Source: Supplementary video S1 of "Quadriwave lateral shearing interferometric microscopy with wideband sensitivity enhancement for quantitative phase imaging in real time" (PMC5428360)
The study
The authors build a label-free microscope that measures the optical path difference (OPD) of transparent samples. Light from a red LED (623 nm) passes through the specimen, is split onto two cameras, and each camera records a quadriwave lateral shearing interferogram with a different lateral shear. The phase image is computed from the pair, and compared with that from a conventional single-shear instrument.

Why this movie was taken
It tests the method on living cells. Red blood cells in plasma, sandwiched between two cover glasses, are imaged with 100x NA 1.4 oil objectives; species and treatment are not stated. There is no dye: colour is OPD in nm (black 0, through red and yellow, to white above 300), reflecting thickness and refractive index along the light path. There is one panel, with a clock in seconds from 0 to 11.3586 s (169 frames, about 0.07 s apart). No scale bar is shown. The panel is not labelled by method; it is probably the two-shear version, but this is unsure.

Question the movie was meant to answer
What can be seen of the cells and the background in phase images over time, and how clean are the images?

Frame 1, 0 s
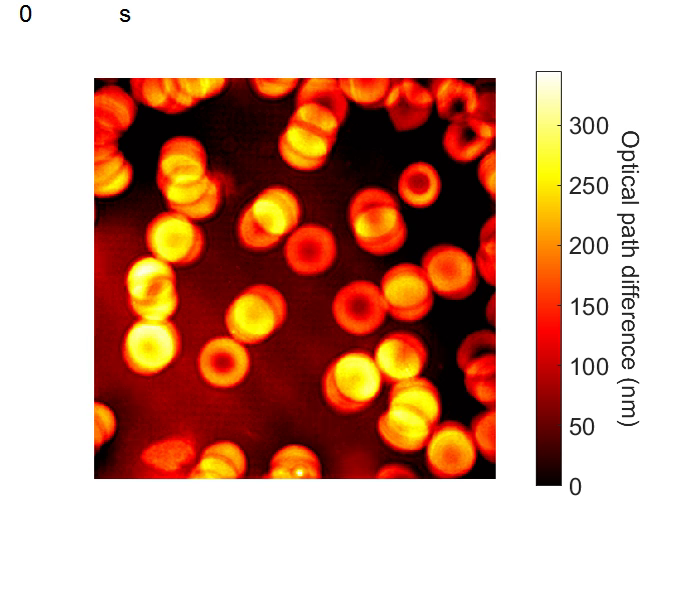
These are red blood cells in their own protein-rich plasma, and many have joined face to face into short, tilted stacks, the start of rouleaux. The discoid shape with a thin centre suggests mammalian cells, which lack a nucleus and are essentially a concentrated haemoglobin solution inside a membrane braced by a spectrin skeleton. Haemoglobin's high refractive index provides the contrast, so optical path difference (OPD) reports haemoglobin thickness along the light path. Isolated cells show the biconcave profile, with roughly 150 nm or more at the rim and a clear dip at the centre. Where discs overlap, the delays add, reaching about 250–300 nm in lens-shaped zones, so those zones need not mean denser cells.

In other work, fibrinogen and other large plasma proteins draw discs together by bridging or depletion; the stacks here probably formed that way before filming. One single cell is smaller with a relatively thick rim, and a few near the field's edge look irregular, perhaps tilted or deformed.

The raised OPD in the plasma on one side is probably residual phase background rather than protein, and it biases absolute thickness there. The movie can now test whether cells drift, stacks rearrange or membranes flicker over about 11 s.

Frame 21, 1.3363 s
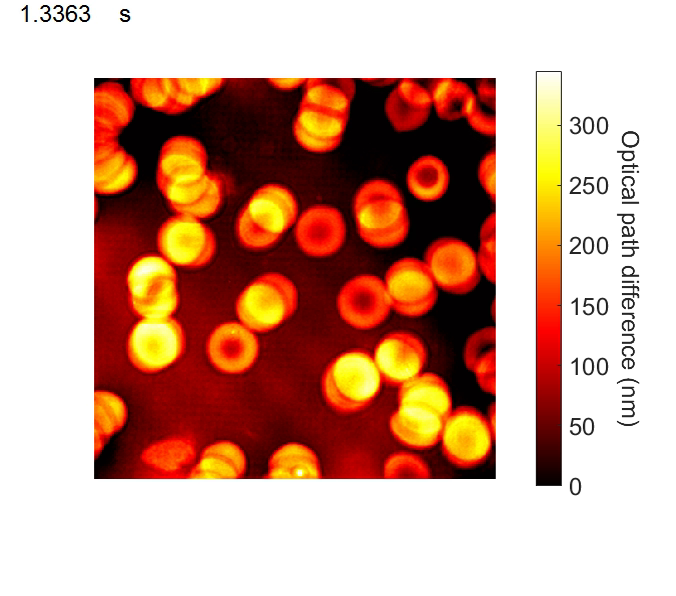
The plasma is now creeping past the cells, carrying some and leaving others fixed. The stack near the top edge and the free disc in mid-field move steadily in the same direction, up to about 0.4 of a cell diameter in 1.3 s, and a pair and a single disc, touching rim to rim, travel together. The pair beside the free disc barely moves, nor do several other stacks or the irregular cell. Such uneven motion rules out stage drift alone; residual flow between the glasses is the likely driver, with the stationary cells probably adhering to or wedged against the glass.

The moving top stack largely keeps its overlap pattern, so its face-to-face contacts withstand this gentle shear. The free disc slides past the fixed pair without joining it, showing that proximity alone is not enough for stacking here. One stack near the lower corner shifts and its overlap zone changes, while its neighbour's OPD rises, probably from tilt or greater disc overlap rather than added haemoglobin.

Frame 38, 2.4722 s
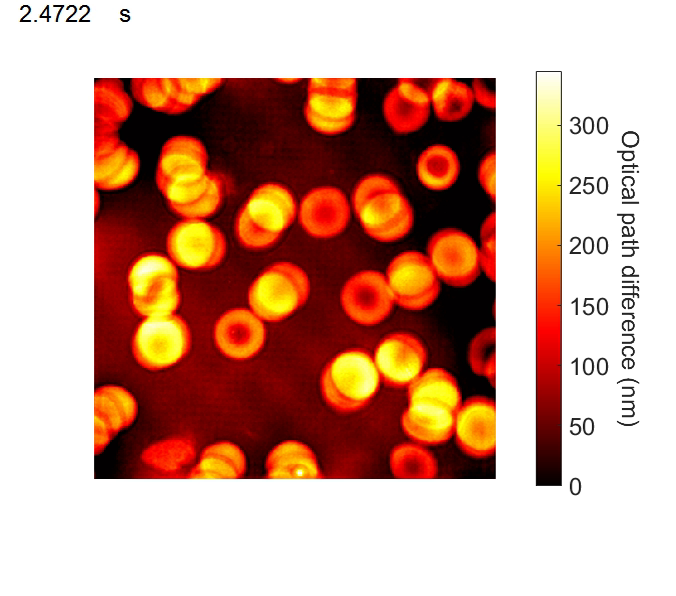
The plasma is still creeping in broadly the same direction and at a similar pace, and shear is now turning the stacks as well as carrying them. The top stack and the free disc each travel a bit over a third of a cell diameter in 1.1 s. The top stack pivots with its overlap bands intact, and the pair on the far side of the free disc swings by nearly 20°, so these contacts hold while the cells rotate. The free disc slips between two pairs without joining either.

A cell near the top edge rounds up only partly: its sharp pointed end blunts but remains as a corner, while the neighbour overlapping it slides back toward the edge. Its spectrin-braced membrane may be relaxing as that neighbour's push or an adhesion eases, though reorientation could look similar.

The outermost cell of the lower-corner group drops in OPD as it drifts, which favours tilt, changing overlap or the uneven background over a change in haemoglobin.

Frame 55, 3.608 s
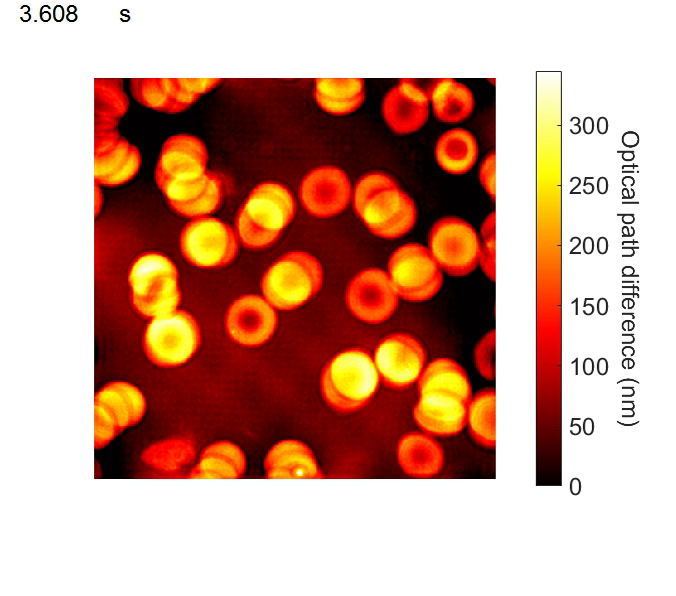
The flow now undoes a contact: near the left, the bright cell that had been touching the stationary stack slides off it, and plasma opens between them at about 3 s. It heads sideways toward the fixed pair and is almost against it.

Elsewhere the plasma keeps its pace, but the paths clearly spread: the free disc heads straight toward the top edge, covering about 0.4 of a diameter, while the small thick-rimmed cell moves farther and obliquely. Cells on the side with raised plasma OPD shift mainly sideways. Plasma is probably being steered around cells stuck to the glass, several of which have not moved.

Contact with an anchored neighbour does not prevent motion. The round cell at the other end of that stationary stack swings sideways around its tip while still overlapping it slightly, suggesting a contact that can roll or slide. The mid-field pair and single disc travel together, still rim to rim, by weak adhesion or simply shared flow.

The cell near the top edge keeps its blunt corner.

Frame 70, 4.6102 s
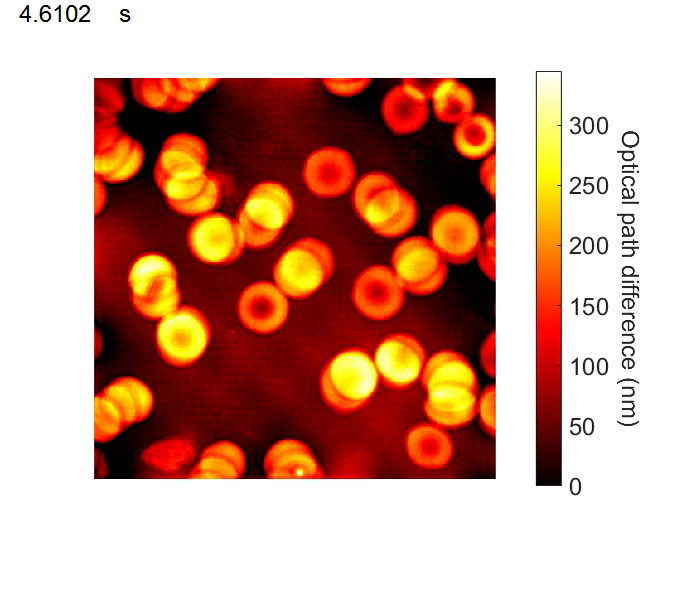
The plasma flow is now delivering cells to their neighbours, so drift is creating new chances for adhesion. The small thick-rimmed cell travels obliquely by about half its own diameter and ends up against the irregular cell near the top corner. On the way its rim OPD becomes lopsided, probably because it tilts rather than because haemoglobin moves within it. A bright cell or stack near the left likewise closes on a fixed pair until their edges meet. Neither contact shows a broad new overlap zone, so face-to-face stacking has not yet followed.

The free disc keeps its pace, about 0.4 of a diameter in 1 s, so the driving flow is steady. The chain of disc, pair and disc beyond it moves more slowly, with its far end advancing most, so it slowly pivots; wall friction or a weak attachment at the lagging end probably holds it back. The round cell beside the stationary stack keeps swinging without letting go, supporting a contact that can slide or roll.

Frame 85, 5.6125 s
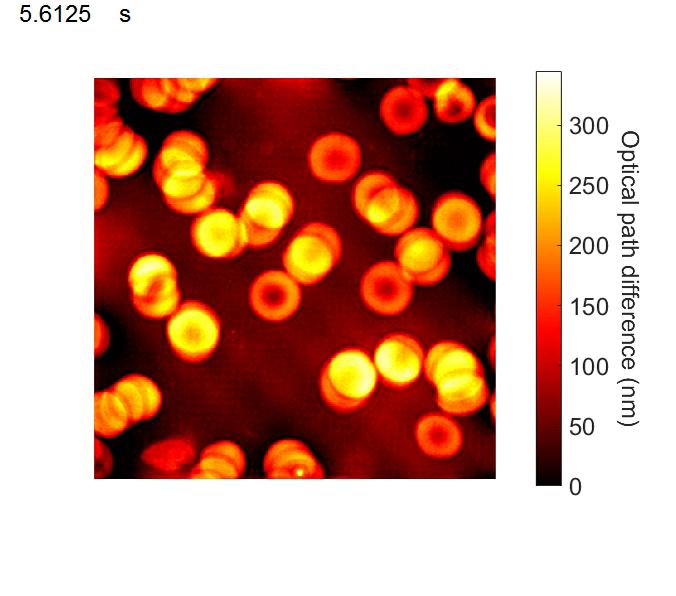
The flow is now testing the contacts it helped make, and they behave differently. The small thick-rimmed cell rolls past the irregular cell near the top corner, their rims just parting, and is carried toward the field edge, so that meeting was a passing collision rather than lasting adhesion. Near the left, the bright cell slows by about a third to roughly 0.1 of a diameter per second but keeps pressing onto the fixed pair, and a narrow high-OPD overlap at their edges about doubles in width. It may be wedging there or starting to stack; OPD alone cannot show binding.

The chain of disc, pair and disc turns by several degrees with its spacing kept: one end moves mainly sideways while the other heads toward the top edge. This near-rigid rotation makes weak edge-to-edge adhesion more likely than simple shared flow. The lower-corner stack also pivots, staying joined as its bands tilt.

The free disc slows to about 0.3 of a diameter in 1 s, and its outline becomes slightly squarer with a shallower dip, probably from mild tilt or bending.

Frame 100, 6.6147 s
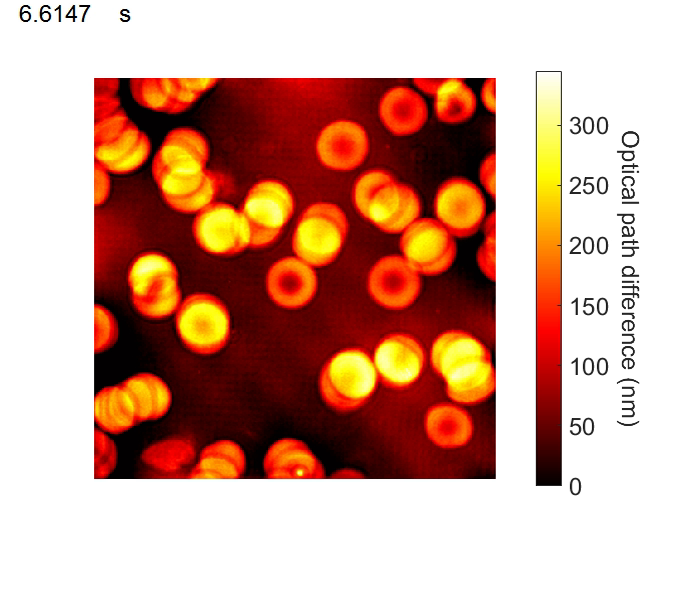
Shear keeps turning linked cells while their contacts hold, and the mid-field pair with its single disc now shows this well. The group swings about 10° and travels roughly 0.4 of a cell diameter with its rims still touching, so weak edge adhesion now looks likelier than shared flow alone, though parallel streamlines could still mimic it. The disc–pair–disc chain also turns further, its far end again heading most directly toward the top edge.

The free disc stays slow, at about 0.3 of a diameter in 1 s, and its squarish outline rounds up. Elastic recovery of the spectrin-braced membrane or a tilt relaxing would both fit.

The bright cell against the fixed pair creeps by about 0.1 of a diameter, and its overlap with the pair widens to roughly 0.2 of a diameter. Slow growth of the contact fits stacking somewhat better than simple wedging, but flow pushing one disc over another remains possible. Farther down, the round cell swinging around a stationary stack edges outward until the two seem to touch only at their rims; that contact may be peeling. The two bright, anchored cells near the lower edge stay put while the stack beside them is carried on.

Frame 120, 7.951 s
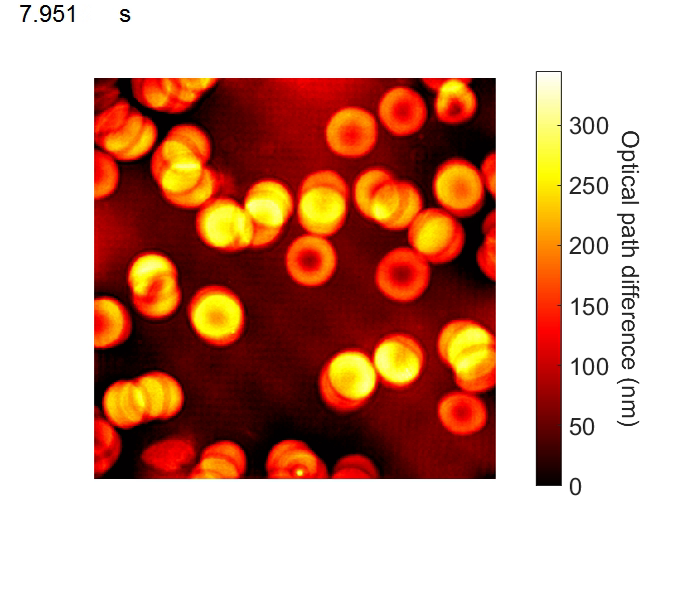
The flow has now broken a contact at the left stack while others hold or bend. The round cell that was swinging around the stationary stack separates at about 7.4 s, and clear plasma opens between their rims; the peeling suspected earlier ends in release, so that edge contact was weak enough for this gentle flow to undo. The bright cell against the fixed pair does the opposite, its overlap deepening further as it creeps in.

The mid-field pair and its single disc travel about 0.6 of a diameter and turn nearly 20° without their rims parting, strengthening the case for adhesion. The disc–pair–disc chain no longer turns as a rigid body: its far link swings about 15° while the near link barely turns, so it now hinges at the pair. That pair's high-OPD overlap narrows, probably as its discs slide or tilt, perhaps because the pair brushes the fixed pair beside it.

The free disc slows to roughly 0.2 of a diameter per second as it nears a stationary disc, perhaps because wall friction or plasma squeezed between them resists it.

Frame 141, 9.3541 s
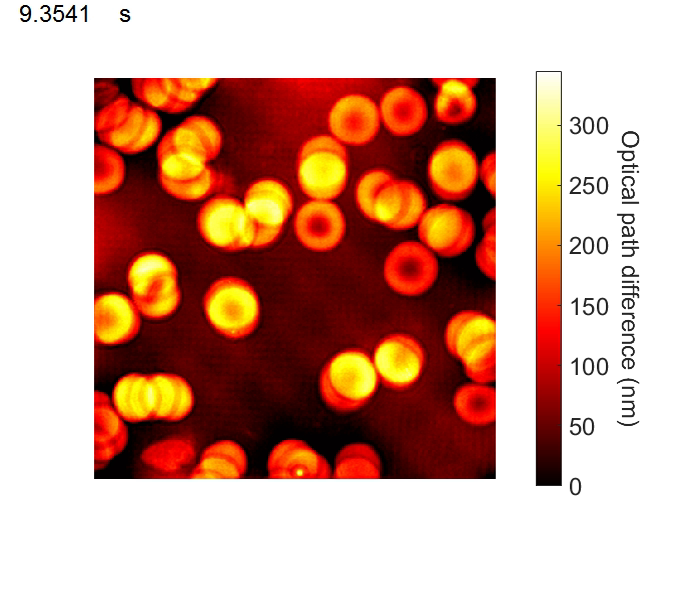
The flow has opened another contact while making new ones. In the disc–pair–disc chain, the far member advances about a third of a diameter toward the top edge and plasma now separates it from the pair. A lower-OPD crescent and high OPD suggest that this member is itself two nearly coaxial discs. The near disc's rim overlap with the pair also thins until they barely graze. The free disc, still slow at under 0.2 of a diameter per second, drifts until its rim meets the stationary disc. There is no overlap, so this is contact rather than stacking.

The upper-left stack starts to give: its upper discs swing sideways by about a quarter of a diameter around the lowest one and its high-OPD overlap shrinks by roughly a quarter, so face-to-face contacts slide or tilt too. The mid-field pair and its disc move about 0.6 of a diameter and turn nearly 10°, still touching.

Near the left, the released round cell keeps moving away. Its OPD exceeds that of single discs and it has a crescent along one side, suggesting two nearly coaxial discs whose face-to-face contact held. Another round cell drifts in from the field edge and its rim reaches the same stationary stack.

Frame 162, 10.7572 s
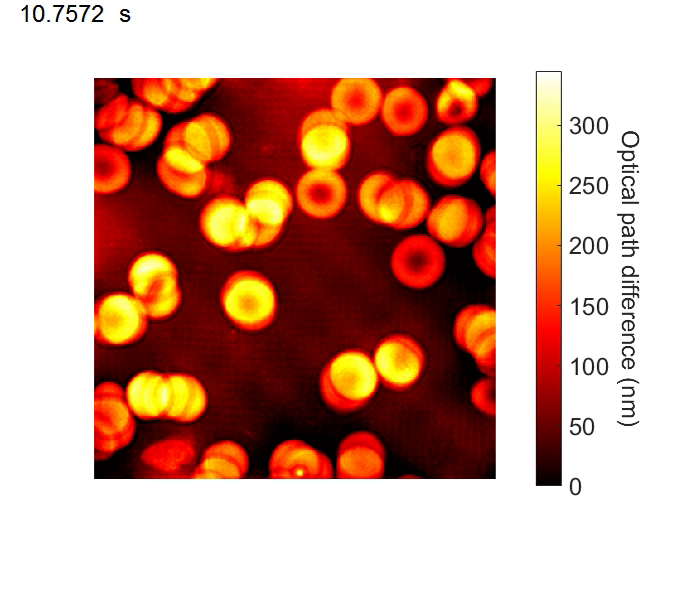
The flow is now packing cells into a queue while one stack keeps sliding. The mid-field pair catches the free disc from behind until their rims meet, and from then on the free disc speeds up, moving about 0.4 of a diameter around the stationary disc's rim without stacking. The pair is probably pushing it along. The single disc behind the pair stays in contact and presses in slightly, its rim overlap widening. Persistent touching while the group turned still allows weak adhesion, but crowding behind slower cells explains the present squeeze.

In the upper-left stack, the upper discs shift another 0.2 of a diameter while the lowest moves much less, and their high-OPD overlap narrows further. Face-to-face contacts can evidently slide or tilt under this shear, while the cells remain joined.

Near the left, the newly arrived round cell now overlaps the rim of the stationary stack, close to where the earlier one was released, so the site can be reoccupied. The chain's broken far link keeps opening, and its near disc now trails the pair with only a thin gap between their rims. The released round cell drifts on, still overlapped. The two bright anchored cells have not moved, so attachment to glass is the likely cause.

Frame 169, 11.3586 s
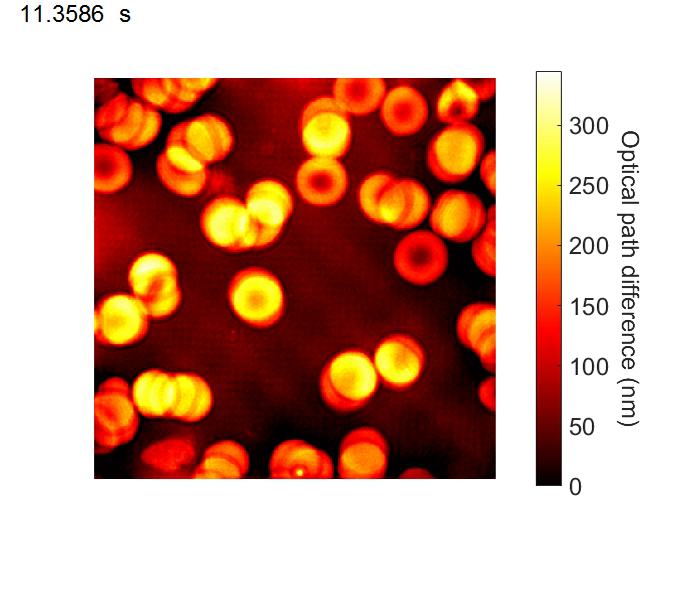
The flow is still feeding cells into the queue, which moves as a train without stacking. In 0.6 s the pair and the disc behind it each advance about a quarter of a diameter, and the free disc ahead somewhat less as it slides or rolls around the stationary disc's rim without being caught. No broad face-to-face overlap appears, so the crowding is probably hydrodynamic, with weak adhesion possible.

The upper-left stack has almost stopped sliding: its discs and overlap hardly change over this short interval, so the joined cells have settled for now. The round cell that came to the left stack stays overlapped with its rim. The chain's broken far link has stopped widening: its far member slows as it meets the irregular cell, which may obstruct it.

The two anchored cells keep their positions and OPD. Raised plasma OPD still lies along the left side and near the top, but the left patch is the one that has persisted throughout; the others have risen and faded as cells moved. Residual phase background therefore remains likelier than protein, although it is not fixed. Membrane flicker cannot be distinguished here.

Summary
Red blood cells in their own plasma form short face-to-face stacks, probably drawn together by large plasma proteins. Plasma creep between the glasses then tests those contacts. Haemoglobin gives the contrast, so overlapping discs add their OPD. From 0 to about 4.6 s, the free disc drifts at about 0.3–0.4 of a diameter per second and other loose cells at similar or lower speeds, while several cells, probably stuck to glass, stay fixed. A bright cell slips off the left stack at about 3 s and meets a fixed pair, where its overlap slowly widens to the end. At 4.3–5.6 s the small thick-rimmed cell touches the irregular one and rolls past. More edge contacts fail, at the left stack by about 7.5 s and in the disc–pair–disc chain by 9.4 s; another round cell then docks on the left stack. Face-to-face stacks survive, though the upper-left one swings and slides between about 8 and 10.8 s. By the end, free cells queue around a stationary disc without stacking. Outlines tilt or bend slightly; no cell visibly bursts.

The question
The movie answers this partly. Without dye, all frames show cell outlines, central dips, overlap bands and their motion; the 0, 5.6 and 9.4 s frames are especially clear. The anchored pair keeps its place and pattern, and its OPD at 11.4 s is within about 10 nm of that at 0 s, but it rises by about 20–35 nm in between, so the absolute signal drifts. The plasma background is less clean: it has fine texture, dark halos beside cells and broad patches. The patch on the left persists at about 65–90 nm, while plasma near the top climbs from about 20 to 80 nm and that toward the bottom falls by 30 nm or more as cells move; some areas sit at the zero of the scale. Absolute thickness is therefore uncertain. No conventional single-shear movie is shown for comparison, and membrane flicker is not resolved.

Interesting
1. Contact type seems to set survival: three edge contacts failed, while overlapping stacks slid but held. The bright cell's contact with the fixed pair spreads quickly and then creeps, as in the sliding and creeping phases described for red cell doublets forming in plasma (PMC9763627), which suggests capture. The pattern is fairly clear, true adhesion less so: in tweezer experiments cited there, the pulling force rose as contact area shrank, so area alone need not set strength. Controlled flow with fibrinogen or dextran varied, against protein-free buffer, would measure detachment shear.

2. The pair near the upper right turns roughly 50° over the movie. From 3.6 s one disc barely moves while the other swings around it and their overlap narrows. That disc may be tethered to glass at a small spot, letting the pair pivot. The rotation is clear; the tether is a guess. Interference reflection microscopy and albumin-coated glass could test it.

3. The small thick-rimmed cell is about 0.8 of its neighbours' diameter. It could be a microcyte, a partly sphered cell or a tilted disc. My confidence is low because only one is seen and it leaves the field. Tomographic phase imaging of many cells would give volume and haemoglobin content.

